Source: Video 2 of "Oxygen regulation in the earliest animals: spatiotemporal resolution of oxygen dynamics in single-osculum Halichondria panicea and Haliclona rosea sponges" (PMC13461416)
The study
The authors grow small sponge explants, each with one osculum, on transparent oxygen-sensitive planar optodes and use luminescence lifetime imaging to follow oxygen at the explant base over days, comparing two demosponge species.

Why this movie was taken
It is an excerpt from the roughly 70.6 h recording of one untreated Haliclona rosea explant (ID 2), kept in darkness at about 15 °C in flowing, fully oxygenated seawater (salinity 20) with Rhodomonas algae added twice daily. Single panel, bottom view. The black outline is the contour of the sponge base on the optode; outside it is ambient seawater. Colour reports oxygen, not tissue: white is fully oxygenated (100% air saturation) and black is anoxic, with intermediate levels apparently running through reds, yellow and blues. The osculum and canals are not marked. The printed clock is relative time, apparently h:min, 00:00 to 07:15, about 1 min per frame. Maximum theoretical resolution is about 100 µm; there is no scale bar.

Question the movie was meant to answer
How is oxygen distributed across the sponge base, and does its pattern in space and time change during the recording?

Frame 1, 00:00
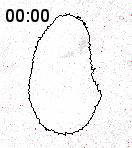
A Haliclona rosea explant is a small filter pump made of living tissue. Flagellated choanocytes, grouped in chambers, draw seawater through pores in the surface and push it through branching canals to a single osculum. In demosponges generally, that current carries food and oxygen deep into the body, while choanocytes, pinacocytes, the motile cells of the mesohyl and any resident microbes consume the oxygen. The base is glued to an impermeable sensor, so it probably depends heavily on internal canal flow, with some diffusion from the edges. Basal oxygen therefore reports the balance between delivery and respiration. If pumping slows or canals contract, the tissue should draw its own oxygen down, and the pattern of loss would hint at which regions are poorly flushed. Darkness rules out photosynthesis as a local source.

At the start, supply is keeping up with demand: virtually the whole base reads near full air saturation, indistinguishable from the surrounding seawater. Only two faint patches toward the narrower end, one close to the flank, may sit slightly below saturation, though they are near noise level. The simplest reading is an actively ventilated sponge, but pumping itself is not visible here, and low respiration could contribute.

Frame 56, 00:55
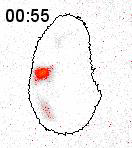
The sponge is now losing oxygen in pockets that shift through its tissue while the rest of its base stays near saturation, so supply appears to be failing locally, not throughout the body. In the narrow half, the weak deficit leaves the indented flank, lies near the midline by 00:10, then draws out toward the tip by 00:25 and strengthens there until about 00:45. By 00:55 it has lost roughly half its strength. Two new pockets appear along the opposite flank between 00:40 and 00:46. The mid-flank one deepens sharply, reaching clearly reduced oxygen but not anoxia, while the one nearer the broad end stays shallow.

A whole-body pumping stop should have lowered oxygen much more widely. More likely, a few canals or chambers narrowed or slowed, and the surrounding cells respired the oxygen left there. The deepest pocket lies just inside the margin, so distance from open water alone does not explain it. A local rise in respiration is possible, since flow is not visible. The opening patches persisted and moved coherently, so they were small real deficits, and the failing state can probably pass from one tissue region to the next.

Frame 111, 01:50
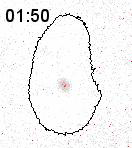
The sponge restores oxygen along the flank opposite its indentation, but the deficits there move as they fade, so the poorly supplied state is being handed on through the tissue. The mid-flank pocket stays deep until about 01:05, loses most of its deficit by 01:15, and meanwhile drifts about a fifth of the base length toward the narrow end before it is lost around 01:50. The pocket toward the broad end strengthens until 01:10 and then works inward. Between 01:42 and 01:46 it stretches into a faint streak across the body, and the central deficit of 01:50 grows at the streak's inner end. The two are therefore probably one continuous event.

Regions do not act in step: the tip of the narrow end loses oxygen from about 01:05 to 01:20 while the mid-flank recovers. Reversible, moving deficits do not fit dead or permanently unflushed tissue. More likely, neighbouring canals or chambers narrow and reopen in turn, with diffusion from the surroundings helping recovery. Falling local respiration would look similar, but it would have to travel in the same way.

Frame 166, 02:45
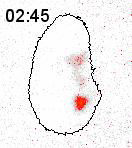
The sponge passes its deficit from the centre of the base to the indented flank and then toward the broad end, so ventilation is probably failing in one connected stretch of tissue after another. The central pocket creeps toward that flank and fades, but from about 02:05 it sends a faint arm toward the narrow end. That arm strengthens into a deep pocket by 02:27, which spreads toward the flank by 02:36 with a weaker tail running toward the broad end. By 02:45 it has partly recovered, while a deeper pocket, barely hinted at 02:36, has opened near the broad end.

Each pocket grows out of a faint extension of the one before, so the failure is probably handed from neighbour to neighbour. Since 01:05 the main deficit in the broad half has gone from one flank, through the centre, to the other, as expected of a curved front turning through the tissue. Contractions run as waves over the body of another demosponge, Tethya [PMC1502136], which makes linked canals narrowing in sequence plausible, although oxygen-poor water moving along a canal could look similar. The narrow-side pocket formed within about nine minutes, fitting respiration in poorly flushed tissue. The rest of the base stays near saturation, again arguing against a whole-body pumping stop.

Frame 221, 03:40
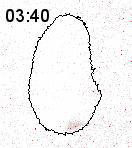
The sponge carries its oxygen deficit on toward the broad end while the tissue behind recovers, so the poorly supplied zone is a travelling state. The pocket near the broad end creeps from 02:45, flattens into a weak, curved band by 03:03, deepens again by 03:15, then advances more slowly and is nearly gone beside the margin at 03:40. The weaker tail along the indented flank follows the same direction and clears by about 03:22.

The zone covers only about a fifth of the base length in 55 minutes, and it deepens again on the way. That weakens my earlier idea of oxygen-poor water carried along a canal, which should move faster and reoxygenate. The travel also continues the same turning path, from the opposite flank through the centre to the indented flank and now to the broad end. This fits a slow rotating, spiral-like wave in which successive canals or chambers slow or narrow and then reopen. A single crawling animal is unlikely, since several pockets were present at once and new ones grew ahead of old ones; moving respiring cells remain a weaker possibility. The fading may mean flow resumed, helped by seawater at the edge.

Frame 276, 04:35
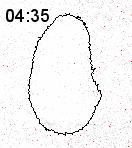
The sponge regains near-full oxygenation across its base and opens no new strong pocket, so delivery again matches or exceeds respiration almost everywhere. The broad-end deficit loses most of its strength by 03:49. A faint trace persists without a break, however, clearly the strongest deficit left in the base, and it slides along the broad-end margin away from the indented flank, lying near the opposite corner at 04:35.

The zone therefore did not end at the margin, as I implied, but turned and followed it, covering about another fifth of the base length at a similar pace. Since 01:05 the deficit has worked about three-quarters of the way around the broad half, clockwise as seen from below. Such steady turning fits a rotating wave of canal narrowing that has weakened, so the pattern is dissipating but has not stopped. In another recording of this explant several pockets circle the opposite way at about twice the pace, which argues against a fixed canal route or a crawling animal. The deficit may be shallow here because nearby seawater resupplies oxygen by diffusion, or because flow falls less; these oxygen maps cannot separate the two.

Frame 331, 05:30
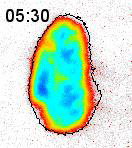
The sponge switches from a slow, circulating local deficit to a nearly synchronous failure of oxygen supply, most likely because pumping has stopped or nearly stopped. The faint trace creeps from the broad-end corner onto the flank opposite the indentation, closing its circuit around the broad half by about 05:10. It deepens there from 05:13, abruptly at 05:17, and runs up that flank toward the narrow end by 05:20. Depletion then crosses the body, reaching the tip and the bulge beside the indentation by about 05:24. Nine-tenths of the base is affected within some eight minutes, far faster than the earlier wave, and by 05:30 the interior is strongly depleted, though not anoxic.

In other sponges, closing ostia and constricting canals slow or halt the feeding current [PMC11883242], and Cliona can close its osculum and stop pumping within two minutes [PMC5157188]. Respiration in unventilated tissue could then cause so rapid a fall. The steep gradient to an oxygenated rim suggests diffusion from seawater has become an important supply. The returning local deficit may have triggered the arrest, though sequence alone cannot show cause. Faint depletion outside the indented flank suggests oxygen-poor water is leaving there, perhaps simply downstream in the ambient flow.

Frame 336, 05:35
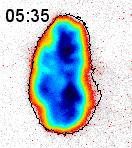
The sponge is now respiring away the oxygen trapped in its interior, and almost no fresh supply seems to be reaching the base. Depletion deepens every minute, and by 05:34–05:35 two cores, one toward each end on the indented-flank side, are close to anoxic. Their fall slows as little oxygen remains to consume. A near-complete pumping arrest fits this best, though flow is still not visible.

The better-oxygenated islands of the central base shrink and vanish by 05:32, and a paler patch beside the broad-end core fades last. These may be water-filled canals holding a larger oxygen reserve, or less active tissue. The oxygenated rim barely changes, as expected if inward diffusion is nearly balancing respiration there.

The opposite-flank pocket is no longer deepest, as I described it at 05:30; it is overtaken by 05:32 and deepens only modestly. Leading the collapse therefore did not make it the most depleted region. Local cell density, water volume and distance from seawater probably now shape the pattern.

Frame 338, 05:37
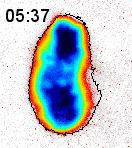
The sponge now redistributes its oxygen deficit, so this is no longer just trapped water being respired away. The narrow-end core grows and most of it nears anoxia. The broad-end core spreads across the base by 05:36, merging with the opposite-flank pocket, while depletion reaches closer to the margin at that side of the broad end.

Meanwhile the waist between the cores regains a little oxygen: small patches brighten by 05:37, part of the opposite-flank pocket recovers, and oxygenated water pushes further inward along the indented flank. Respiration cannot add oxygen, so these places must be gaining some supply. Weak residual flow, or canal contractions shifting water internally, would probably act faster than diffusion across the body. Withdrawal of tissue at the indentation could also let seawater in, though the fixed outline cannot show it.

My earlier picture of a static rim and almost no fresh supply therefore needs softening: the arrest seems incomplete or mechanically active.

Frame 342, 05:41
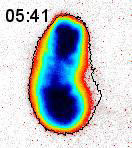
The sponge loses most of the brief oxygen gain at its waist, and respiration again outpaces supply through the interior. The small oxygenated patches there peak around 05:38, shrink over the next two minutes and have merged into depleted tissue by 05:41, when a strand of lower oxygen extends from the broad-end core toward the narrow-end one. Whatever supplied them, perhaps a short pulse of canal flow or squeezed water, did not restart sustained ventilation.

The broad-end core deepens sharply by 05:39, then rounds out and nears anoxia, now matching the narrow-end core, which changes little. The oxygen gradients along the flanks become smoother, as expected when inward diffusion dominates. Still, the waist stays better oxygenated than the narrow-end core although it is no narrower, so it probably has thinner or less active tissue, or some residual supply.

At the indentation, oxygenated water reaches slightly further inward, consistent with local tissue withdrawal or nearby flow. Depletion meanwhile reaches closer to the margin at the narrow tip.

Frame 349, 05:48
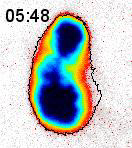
The sponge regains oxygen at its waist while both ends stay nearly anoxic, so supply is again exceeding respiration in the middle but not in the cores. The low-oxygen strand between the cores shifts toward the flank opposite the indentation, breaks up by 05:46, then partly re-forms. At 05:47 a tongue of better-oxygenated tissue abruptly reaches in from the indented flank and persists. Steady diffusion would hardly produce such stepwise changes, so a brief canal inflow or squeezed water is more likely. The smooth gradients at 05:41 were therefore only a lull, not a settled diffusion-dominated state.

The narrow-end core rounds up and moves toward the indented flank. Oxygenated water penetrates further along the opposite flank, while depletion reaches just past the outline on the indented side. This paired shift suggests that contracting tissue is bending or pulling inward, though uneven internal flow could look similar. Meanwhile, the broad-end core widens toward the opposite flank, showing no sign of general reventilation.

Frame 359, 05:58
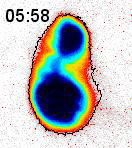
The sponge is separating into two nearly anoxic ends joined by a better-supplied waist, so the pumping arrest persists but does not affect all tissue equally. The broad-end core absorbs its ragged lobe toward the waist, smooths into a dome and widens toward both flanks. Respiration is probably exhausting the remaining oxygen there, with diffusion rounding the edges.

At 05:50–05:51 a spur of low oxygen reaches toward the margin opposite the indentation, then withdraws by 05:53. So quick a reversal suggests oxygen-poor water pushed briefly along a canal, or a short lapse in local inflow.

At the waist, oxygenated wedges from both flanks hold or gain ground and narrow the strand between the cores, while the narrow-end core becomes slightly smaller. On the broad-end side of the indentation, however, depletion moves back toward the outline. The apparent withdrawal there is therefore at least partly reversible, fitting relaxing or shifting tissue, though weaker local flow could look similar.

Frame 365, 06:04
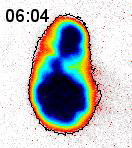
The sponge is losing supply to its waist again, so the separation into two anoxic ends that I described at 05:58 was only temporary. The strand between the cores deepens steadily until it is nearly as depleted as they are, and the oxygenated wedge from the indented flank fades. Its gradual loss looks like respiration outrunning a weakened local inflow. The opposite-flank wedge largely persists, so the two sides are probably supplied separately.

The broad-end core shifts toward the indented flank, pulling back slightly on its other side, and depletion there returns to the outline. Meanwhile the narrow-end core shrinks and oxygenated water edges inside the tip. Tissue contracting at the tip and relaxing or spreading at the indentation would fit this pairing, although redistributed internal water could look similar.

Faint depletion outside the indentation strengthens from about 06:01 and spreads diffusely. Oxygen-poor water is probably escaping there, by squeezing, weak outflow or diffusion, but general reventilation has not begun.

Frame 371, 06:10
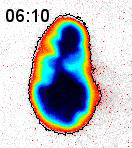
The sponge keeps losing oxygen at the middle and indented side of its waist, and the cores are now joined by a broader, nearly anoxic strand, so no sustained ventilation has returned. The better-oxygenated wedge on the indented side loses its brightest part by about 06:07 and goes on dimming, though a weaker remnant is still there at 06:10, and low oxygen spreads into the tissue between it and the narrow-end core. That gradual loss fits respiration after local inflow has weakened.

Yet the losses are not general. The opposite side of the waist gains a little, and the broad-end core loses its shoulder toward that flank, leaving a sharp step by 06:09–06:10, while its far edge regains a little oxygen around a remaining pointed lobe. The narrow-end core also retreats slightly on its waist-facing, indented side. Such uneven gains suggest small inflows or water shifted between canals, perhaps by contraction; diffusion alone would tend to smooth these edges.

Depletion fills the bulge beside the indentation and persists outside it, so oxygen-poor water probably still escapes there. Outflow could precede reventilation, but the interior shows no general recovery.

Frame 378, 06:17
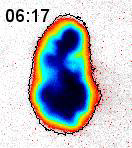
The sponge is now swapping which side of its waist receives oxygen, so local supply is shifting while the general arrest continues. The wedge that had persisted on the flank opposite the indentation fades, mostly between 06:12 and 06:15, as a low-oxygen lobe grows toward that flank. Respiration there has probably outrun a failing inflow. Over the same minutes, the indented side of the waist regains oxygen, and by 06:14 a better-supplied tongue reaches in beside the narrow-end core and stays. The loss on that side that I described at 06:10 was therefore reversible. Contracting canals could be shunting water across the body, or separately supplied canals could be opening and closing.

The narrow-end core retreats from the tip. From 06:16, the waist-facing, opposite-flank part of the broad-end core also regains a little oxygen, blurring its edge. Oxygen thus reaches nearly anoxic tissue, perhaps through weak canal flow with some diffusion. Most of that core stays depleted, so sustained pumping has not returned.

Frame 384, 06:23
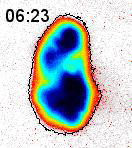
The sponge is resupplying its waist from both sides, and an oxygenated band now crosses the body where a nearly anoxic strand joined the cores. The strand pales first on the side opposite the indentation, thins by 06:20 and gives way over the next two to three minutes. By 06:22 a small patch inside the waist holds slightly more oxygen than the tissue around it. Sideways diffusion from the rim would not readily make such an island, so a canal probably delivers water there, perhaps from tissue above the base.

Both flanks now gain together, so the side-to-side swap I described at 06:17 has given way to a net increase in supply. The lobe near the opposite flank becomes a weaker pocket, still linked to the narrow-end core. The broad-end core loses its opposite-flank shoulder, but its indented side stays nearly anoxic. Local flow may be restarting, and oxygen-poor water still appears to escape beside the indentation, but earlier gains here reversed.

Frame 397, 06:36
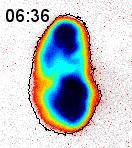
The sponge keeps an oxygenated band across its waist, but the supply feeding it shifts toward the flank opposite the indentation, so general pumping has still not returned. The tongue beside the narrow-end core fades from 06:25 and is lost by about 06:30, and the better-supplied island in the waist blends away. A nearly anoxic lobe then extends from that core into tissue the tongue had supplied, as expected if respiration overtakes a failing inflow. The joint gain from both flanks that I described at 06:23 was therefore brief.

On the opposite flank, the oxygenated wedge widens and reaches further inward, the isolated pocket weakens, mainly after 06:30, and the broad-end core pulls back. Local canals there have probably opened, though contracting tissue could also admit seawater. The narrow-end core swells back toward the tip by 06:27, reversing its earlier retreat, so canals at that end probably remain poorly flushed.

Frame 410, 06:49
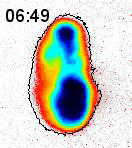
The sponge is now regaining oxygen across its narrow half and along the flank opposite the indentation, so supply is exceeding respiration over a wider area than in the earlier local gains. The wedge at the waist expands steadily toward the narrow end, and the isolated pocket beside it fades, disappearing by about 06:47. The narrow-end core first stretches toward the waist, then shrinks from 06:42, and its tail pales and thins. This weakens my view at 06:36 that this end remains poorly flushed.

The gain is lopsided and grows inward from one flank, so canals there have probably reopened and weak pumping may be resuming. The faint depletion outside the indented flank also weakens from about 06:42, losing around a third of its strength by 06:49, so less oxygen-poor water is leaving the base as recovery begins. Near-saturated water also extends further inside the outline on the gaining flank, so contraction of the margin, with diffusion behind it, could contribute. The broad-end core narrows on the same side but stays nearly anoxic, probably because its canals are still closed or its tissue is denser. Full ventilation has not returned.

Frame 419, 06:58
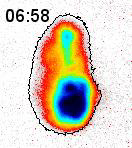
The sponge is reventilating its narrow half: supply now exceeds respiration on both flanks and in the middle, so flow has probably restarted through much of that end. The gain is slight until 06:50, then fast. The narrow-end core loses its near-anoxia by about 06:54, and by 06:58 only a moderate deficit remains, with a thin tail. Near-saturated water also reaches further inside the tip and both flanks.

At the waist, a slanting, better-oxygenated streak appears inside depleted tissue by 06:52 and widens into a band across the body. An internal gain of that shape suggests a canal delivering water, as retreating margins and diffusion alone would work inward from the edge. The residual tail may mark tissue that is still poorly flushed.

The broad-end core stays mostly near anoxia, but its waist-facing part begins to gain oxygen, clearest at 06:58. Recovery therefore seems to be spreading region by region, although the broad end's canals probably remain largely closed.

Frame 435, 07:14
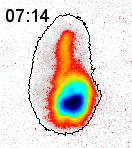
The sponge extends its reventilation from the narrow half into the broad end, so flow is probably returning to canals that I judged largely closed at 06:58. The narrow-end deficit fades steadily to a shallow central strip, while near-saturated water spreads inward, most broadly along the flank opposite the indentation.

In the broad end, the waist-facing tissue gains oxygen first, leaving a small poorly supplied island that fades by 07:14. A sharp, slanting step separates this tissue from the near-anoxic core, so neighbouring canal territories are probably reopening at different times; diffusion alone should blur such an edge. The core shrinks slowly until about 07:12, then distinctly faster, and only its centre is still close to anoxia.

Depletion outside the bulge only fluctuates until 07:10, without a clear surge, then falls by about half around 07:11, just before the core's retreat quickens. It therefore behaves more like a wake of the remaining deficit than a flush of oxygen-poor water, although outflow itself is not visible. Nearly two hours after the collapse began, recovery is well advanced but incomplete.

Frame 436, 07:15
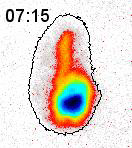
The sponge changes little in this last minute. The wedge of depleted tissue beside the indentation retreats slightly as near-saturated water gains ground, continuing the earlier recovery. The shallow central strip in the narrow half and the broad-end core are almost the same as a minute ago, with the core's centre still close to anoxia. Reventilation is therefore gradual, and the last canals to recover are probably those serving the broad end.

The recording stops before recovery is complete, so it cannot show whether the core regains full oxygen. Across the movie, the same tissue passes from near saturation, through local deficits that slowly circulate around the base, to a nearly synchronous collapse to near-anoxia and largely back again. That reversibility argues against tissue death and fits changes in pumping, probably with canal contraction. Flow and contraction were never imaged, however, and what turned the circulating pattern into a collapse remains unknown.

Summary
A sponge's flagellated choanocytes drive seawater through canals, supplying oxygen that its cells respire. Oxygen at the base reports the balance between the two. From 00:00 to about 05:10 this explant kept most of its base near saturation, but small deficits travelled through it. From about 01:05 the main deficit passed from the flank opposite the indentation through the centre, to the indented flank, around the broad end and back to its first flank by about 05:10: a slow, spiral-like circuit, clockwise from below, that faded after 03:40. Then the pattern changed. From 05:13 the deficit deepened on that flank, and by about 05:25 nine-tenths of the base was losing oxygen; by 05:41 cores at both ends were nearly anoxic. Pumping had most likely stopped or nearly stopped. Overall depletion peaked near 06:04, while the waist repeatedly gained and lost oxygen, probably through intermittent local flow or water shifted by contracting canals. Sustained recovery began around 06:36–06:40, sped up in the narrow half after 06:50 and reached the broad end last. At 07:15 one broad-end core was still close to anoxia. Neither flow nor contraction was imaged.

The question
Yes: oxygen at the base is patchy, and its pattern changes strongly in space and time. The movie answers this clearly for this explant over about seven hours. Two regimes appear: slow local deficits that circulate, advancing about a fifth of the base length per hour, and a nearly synchronous depletion that takes over most of the base within minutes. By 05:48 two nearly anoxic cores lie inside an oxygenated rim; by 06:23 a better-supplied band crosses the waist between them; and by 07:15 only the broad-end core is severely depleted. The movie answers only partly how typical this is, since it shows one collapse in one individual, at the base only. It does not show the cause: reduced pumping is the best inference, but respiration was not measured separately.

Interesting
First, the deficit circulated like a weak rotating wave and returned to the opposite flank, where the collapse then began. Another recording of this explant shows pockets circling the opposite way at about twice the pace, which argues against a fixed canal route or a crawling animal. Canal contractions do travel as waves in other demosponges [PMC1502136, PMC11883242]. I am confident that the deficit moved, moderately confident of a contraction-like wave, and unsure whether it triggered the arrest. Simultaneous tissue imaging and oxygen mapping, plus local mechanical stimulation, would test this.

Second, the waist gained and lost oxygen on its two sides at different times, and recovery came region by region. Canal territories may open semi-independently. I am moderately confident; tracer particles or dye imaged alongside oxygen would test it.

Third, oxygenated water advanced inside the fixed outline and retreated again, and faint depletion lay outside the indented flank from about 05:25, strongest between about 06:10 and 06:40, weakening as the base recovered. Tissue may contract and expel oxygen-poor water, but because the depletion lay mainly on one side it could equally be a wake carried by the ambient flow. I have low confidence; tracking the living margin, osculum and outflow together would separate these.

